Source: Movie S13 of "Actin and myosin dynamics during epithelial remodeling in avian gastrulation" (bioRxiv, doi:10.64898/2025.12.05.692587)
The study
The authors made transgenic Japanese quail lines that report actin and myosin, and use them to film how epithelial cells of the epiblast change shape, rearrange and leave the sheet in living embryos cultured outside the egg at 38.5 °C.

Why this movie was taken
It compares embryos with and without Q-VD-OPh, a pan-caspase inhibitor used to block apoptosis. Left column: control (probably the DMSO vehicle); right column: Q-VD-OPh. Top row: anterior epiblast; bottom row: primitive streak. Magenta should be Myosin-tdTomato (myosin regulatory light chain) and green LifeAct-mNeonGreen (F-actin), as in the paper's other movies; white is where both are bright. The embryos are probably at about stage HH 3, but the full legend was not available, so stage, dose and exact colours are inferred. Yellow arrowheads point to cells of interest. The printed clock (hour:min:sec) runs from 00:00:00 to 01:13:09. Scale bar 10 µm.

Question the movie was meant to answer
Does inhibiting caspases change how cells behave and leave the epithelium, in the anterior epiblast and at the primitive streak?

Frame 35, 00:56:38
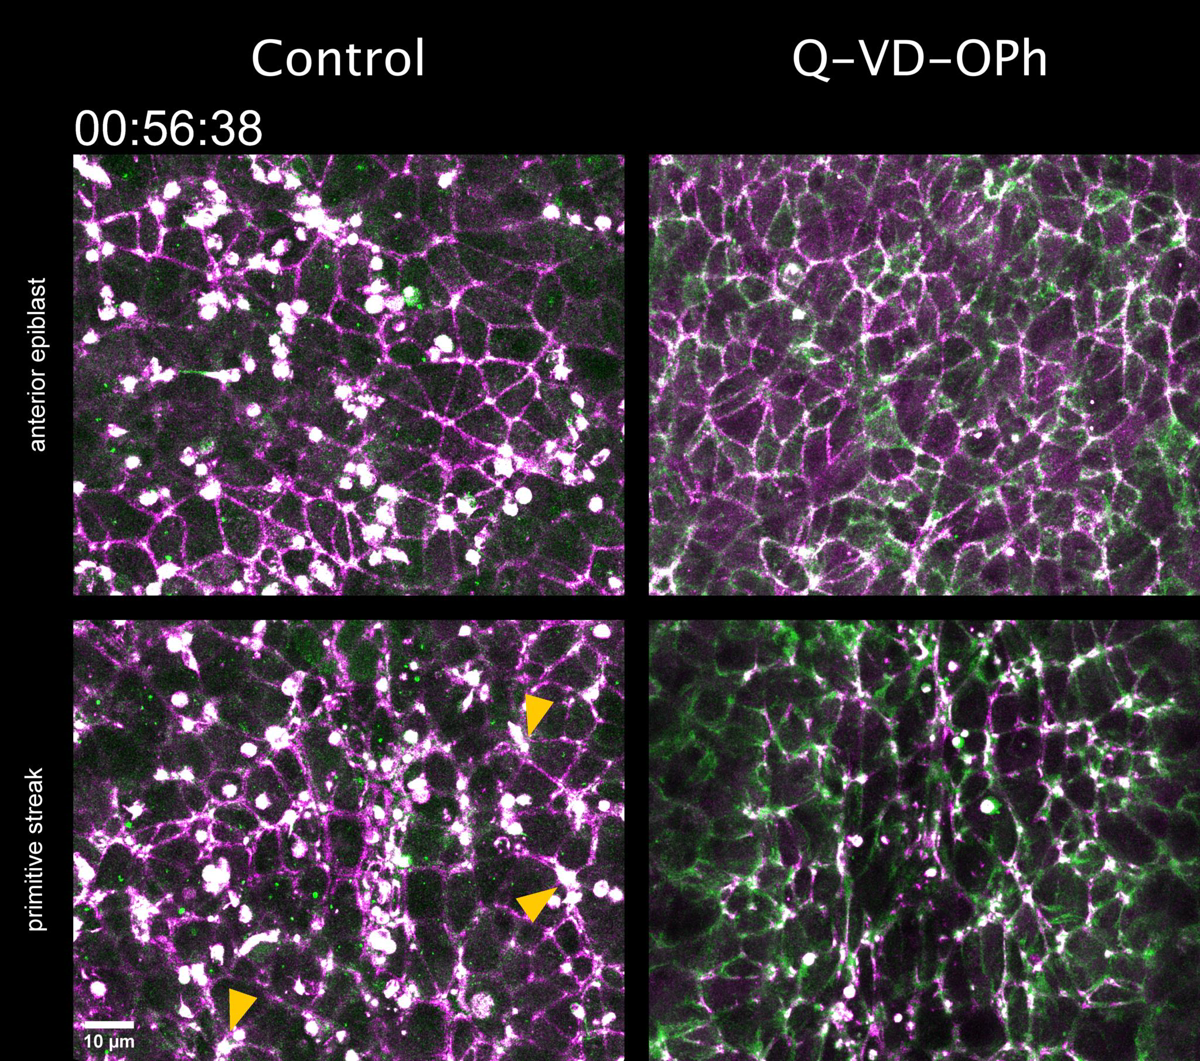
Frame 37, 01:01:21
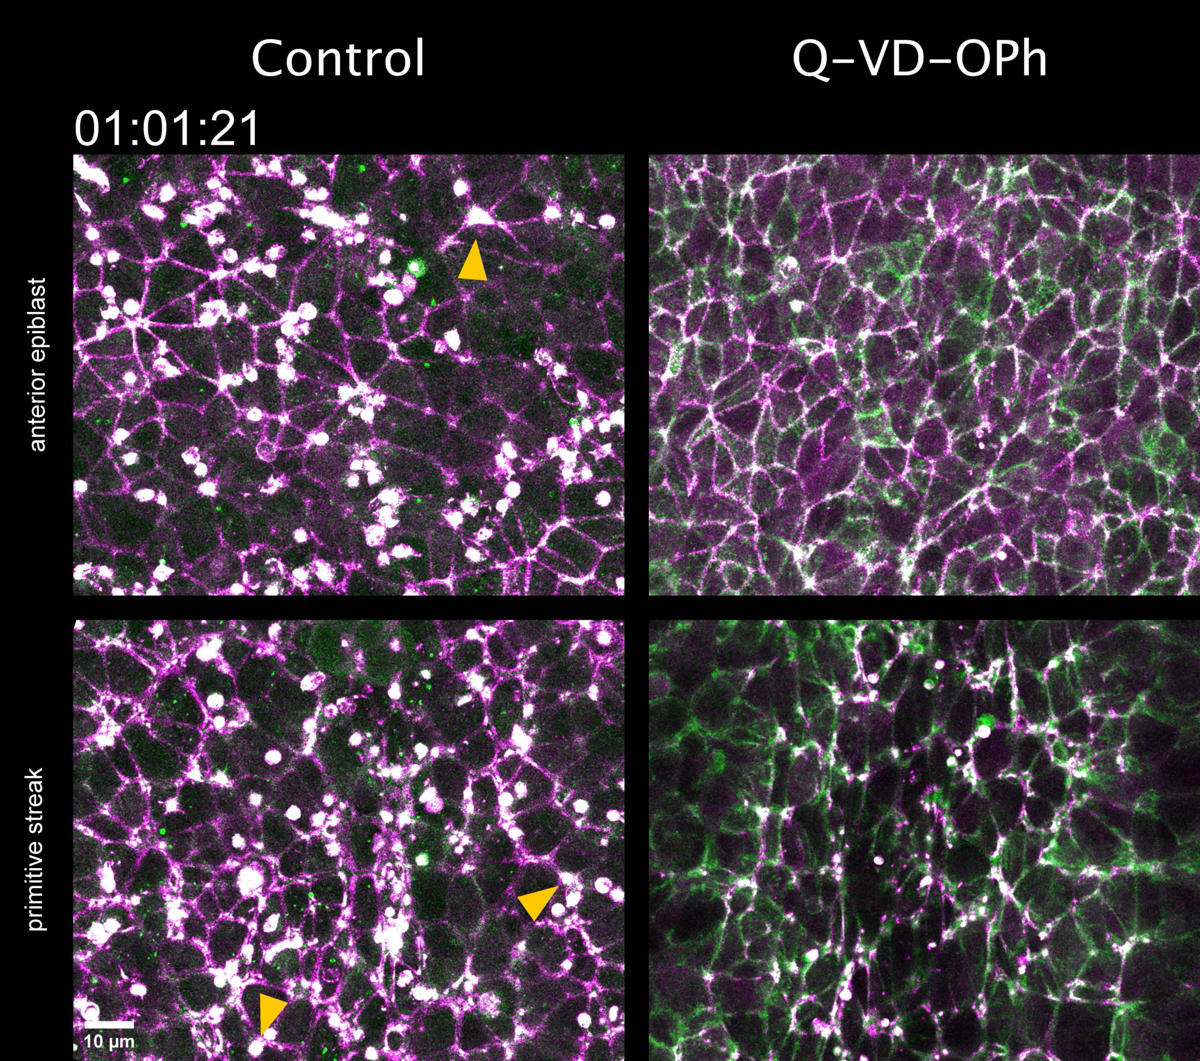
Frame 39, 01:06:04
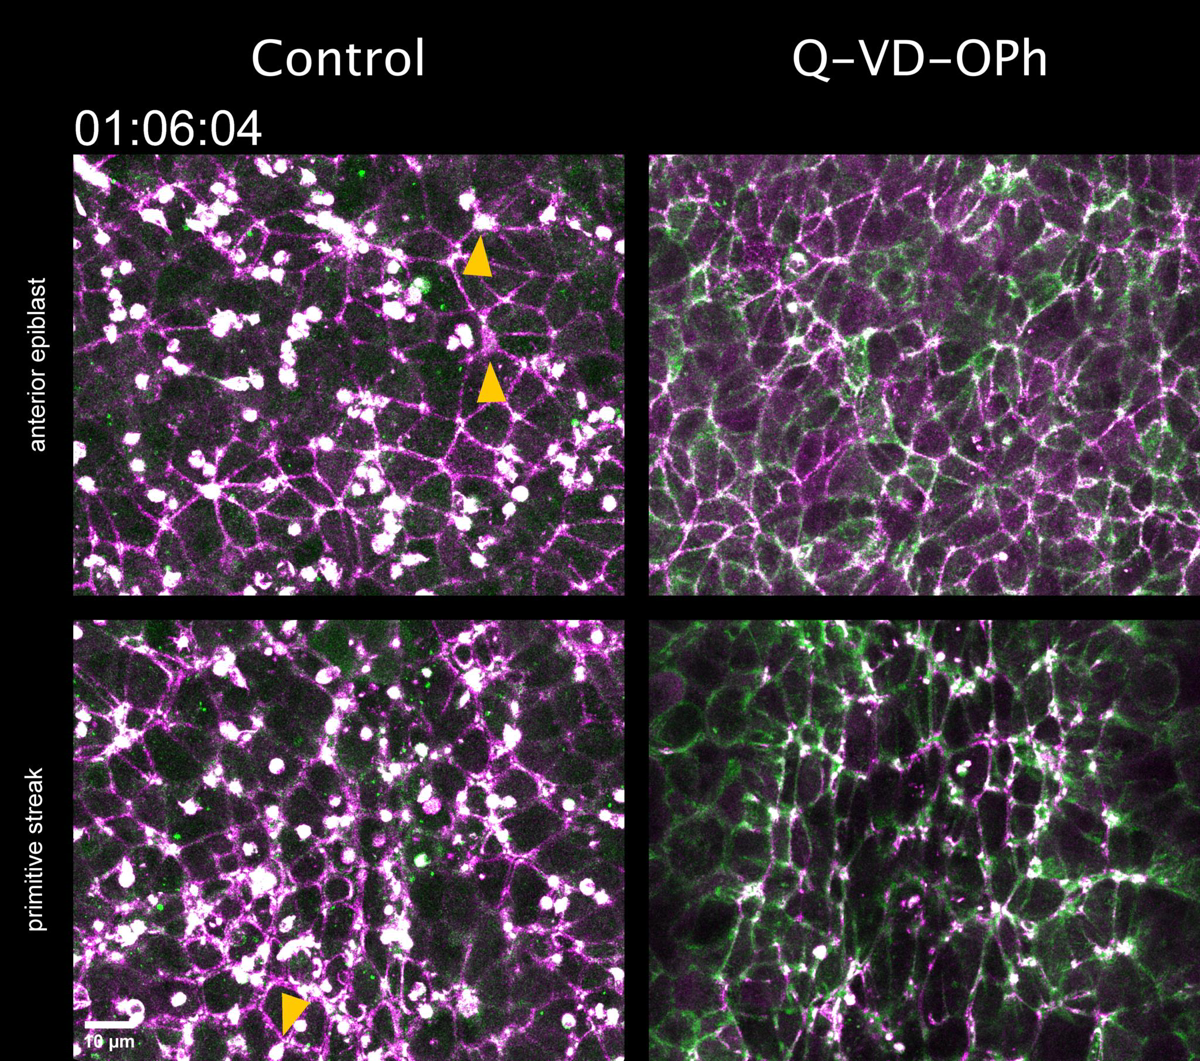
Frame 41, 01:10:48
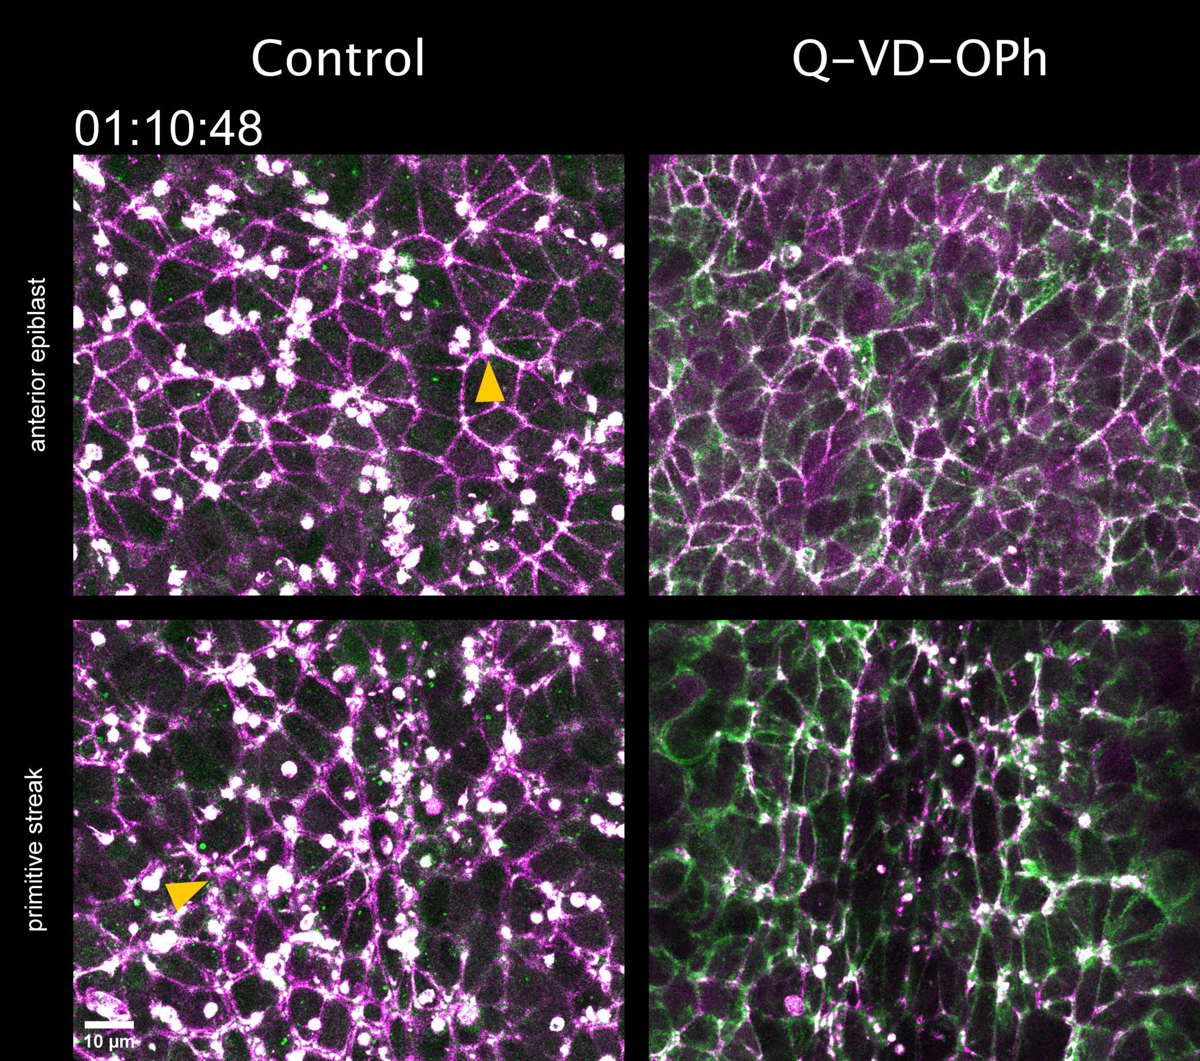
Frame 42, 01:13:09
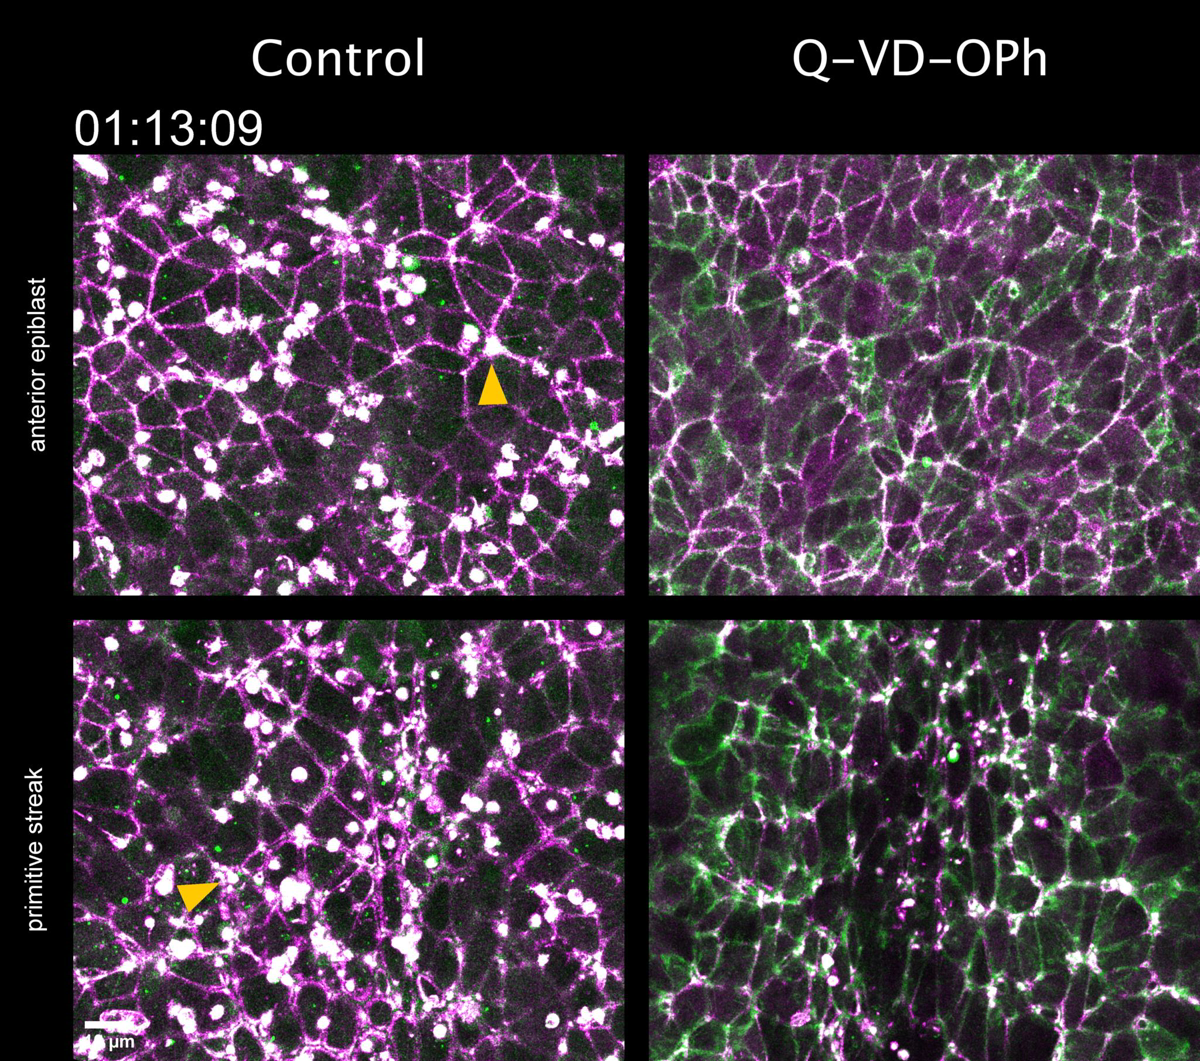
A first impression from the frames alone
Some round bodies sit in the middle of a neighbour's apex and stay there, suggesting engulfment by epithelial cells. Seen: a compact, double-labelled body stays near the centre of what looks like one dark cell profile from about 00:54 to 01:13 while the outline around it moves and reshapes. Other bodies also lie inside profiles, away from junctions. Apical closure leaves its focus where junctions meet, so remains should lie at vertices. Established: early embryonic epithelial cells can engulf apoptotic neighbours. Inference: some bodies have moved from a vertex into a neighbour and are being stored rather than digested. This would explain why bodies last more than 30 minutes, and it goes against the summary's suggestion that remains may lie beyond phagocytic neighbours. A body resting on top of the apex would look the same here.

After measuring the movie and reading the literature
Dead-cell remnant drifts over neighbour, depth unknown
In a quail embryo, one 3-micrometre remnant, probably of a dead cell, moves from a cell junction to the middle of a neighbouring cell's outline, but the flattened movie cannot show whether it lies on top of that cell or inside it, and the paper's account of remnants drifting above the sheet is enough to explain it.

When an epiblast cell dies in the gastrulating quail embryo, its apical actomyosin contracts to a bright plaque. Could some remnants end up inside a living neighbour? The test that would decide, a side view through the body, cannot be made from this flattened movie, and no uptake marker is present. So the answer concerns position in projection only.

What is seen, for one body: a round double-labelled object about 3 um wide is followed from frame 17 to 42, 00:14 to 01:13 (one link by eye). Early on it touches a junction or vertex. In frames 37-42, 6 of 6, it is clear of junctions on every side by 1.6-3.0 um. The passage is not clean: contact returns in frame 36, five frames could not be scored, and junctions are blurred in about 26-36. It travels mostly with the tissue and slips 6-9 um relative to it, depending on the patch used. Other bodies also slip, in mixed directions. Across the panel, bodies lie clear of junctions no more often than random points, 4.4% against 3.9%. Such bodies are two to four times fewer under the caspase inhibitor, as expected for apoptotic remnants.

What is untested is where the body lies in depth. Movie S11, from another embryo, gives side views. Counted per track and without held frames, 3 of 5 candidate shed bodies have centres above the apical edge and 2 of 5 lie at or just below it, while the extruding cell's own remnant remains 3.8 um below to the end. This leans towards bodies on the surface but is weaker than pooled frames suggested, and one of the three may belong to the extruding cell.

The paper, read after most of the measurements, says the plaque is expelled apically and drifts between epiblast and vitelline membrane. Fig 3G' draws the dot off the junctions, Supp Fig 3D shows apical debris in xz, and live movies were maximum-projected. A remnant leaving its vertex and overlying a neighbour is what that predicts. Supp Figs 4 and 5 add extrusion rates and ingression curves, not debris position.

I put surface debris at 0.72 and engulfment at 0.18. Engulfment by embryonic neighbours is established in mouse blastocysts, so it is plausible, but its signs are absent here. What remains new is a single tracked example. The original z-stack behind this panel, read in xz, would settle it.

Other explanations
1. Engulfed by the neighbour, about 0.18. For: vertex-to-middle move, remains in one outline to the end, some shed material in S11 stays subapical. Against: no uptake seen (0 of 4 other movies), no excess of mid-cell bodies, no membrane, phagosome or acid marker; nothing here excludes it. 2. Fragment between or below cells, seen through in projection, about 0.07. For: debris goes both apically and basally, S11 remnant below the edge. Against: lower fragments in Supp Fig 3D are mainly eGFP, the myosin-rich part apical. 3. Midbody or medio-apical actomyosin focus, about 0.03. Against: about 3 um wide, round, saturated, lasting 59 min.

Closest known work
Source preprint (opened) is nearest: same remnants, apical expulsion and drift stated. Left over is only one tracked example ending over a neighbour's profile. PMC8085119 (opened, passages): mouse blastocysts, over 20% of apoptotic cells engulfed by neighbours, no more than 10% escape into cavities, and it mentions engulfment by epiblast cells; shown with membrane stain, RAC1 and TEM, which are absent here. PMC13522565 (not opened, abstract): zebrafish embryonic epithelia engulf at the basal surface. PMC10171865 (not opened): mouse streak ingression.

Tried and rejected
Watershed distance to junction: missed the named body, not used. Ray clearance against random points: no excess. Slip: real but patch-dependent, and cannot tell sliding on top from uptake. S11 pooled body-frames were inflated by held frames 2-10; redone per track, which weakened the apical evidence from '23 of 26 late frames' to 3 of 5 tracks. Sharp bodies beside blurred junctions as a depth cue: dropped, projection and saturation.

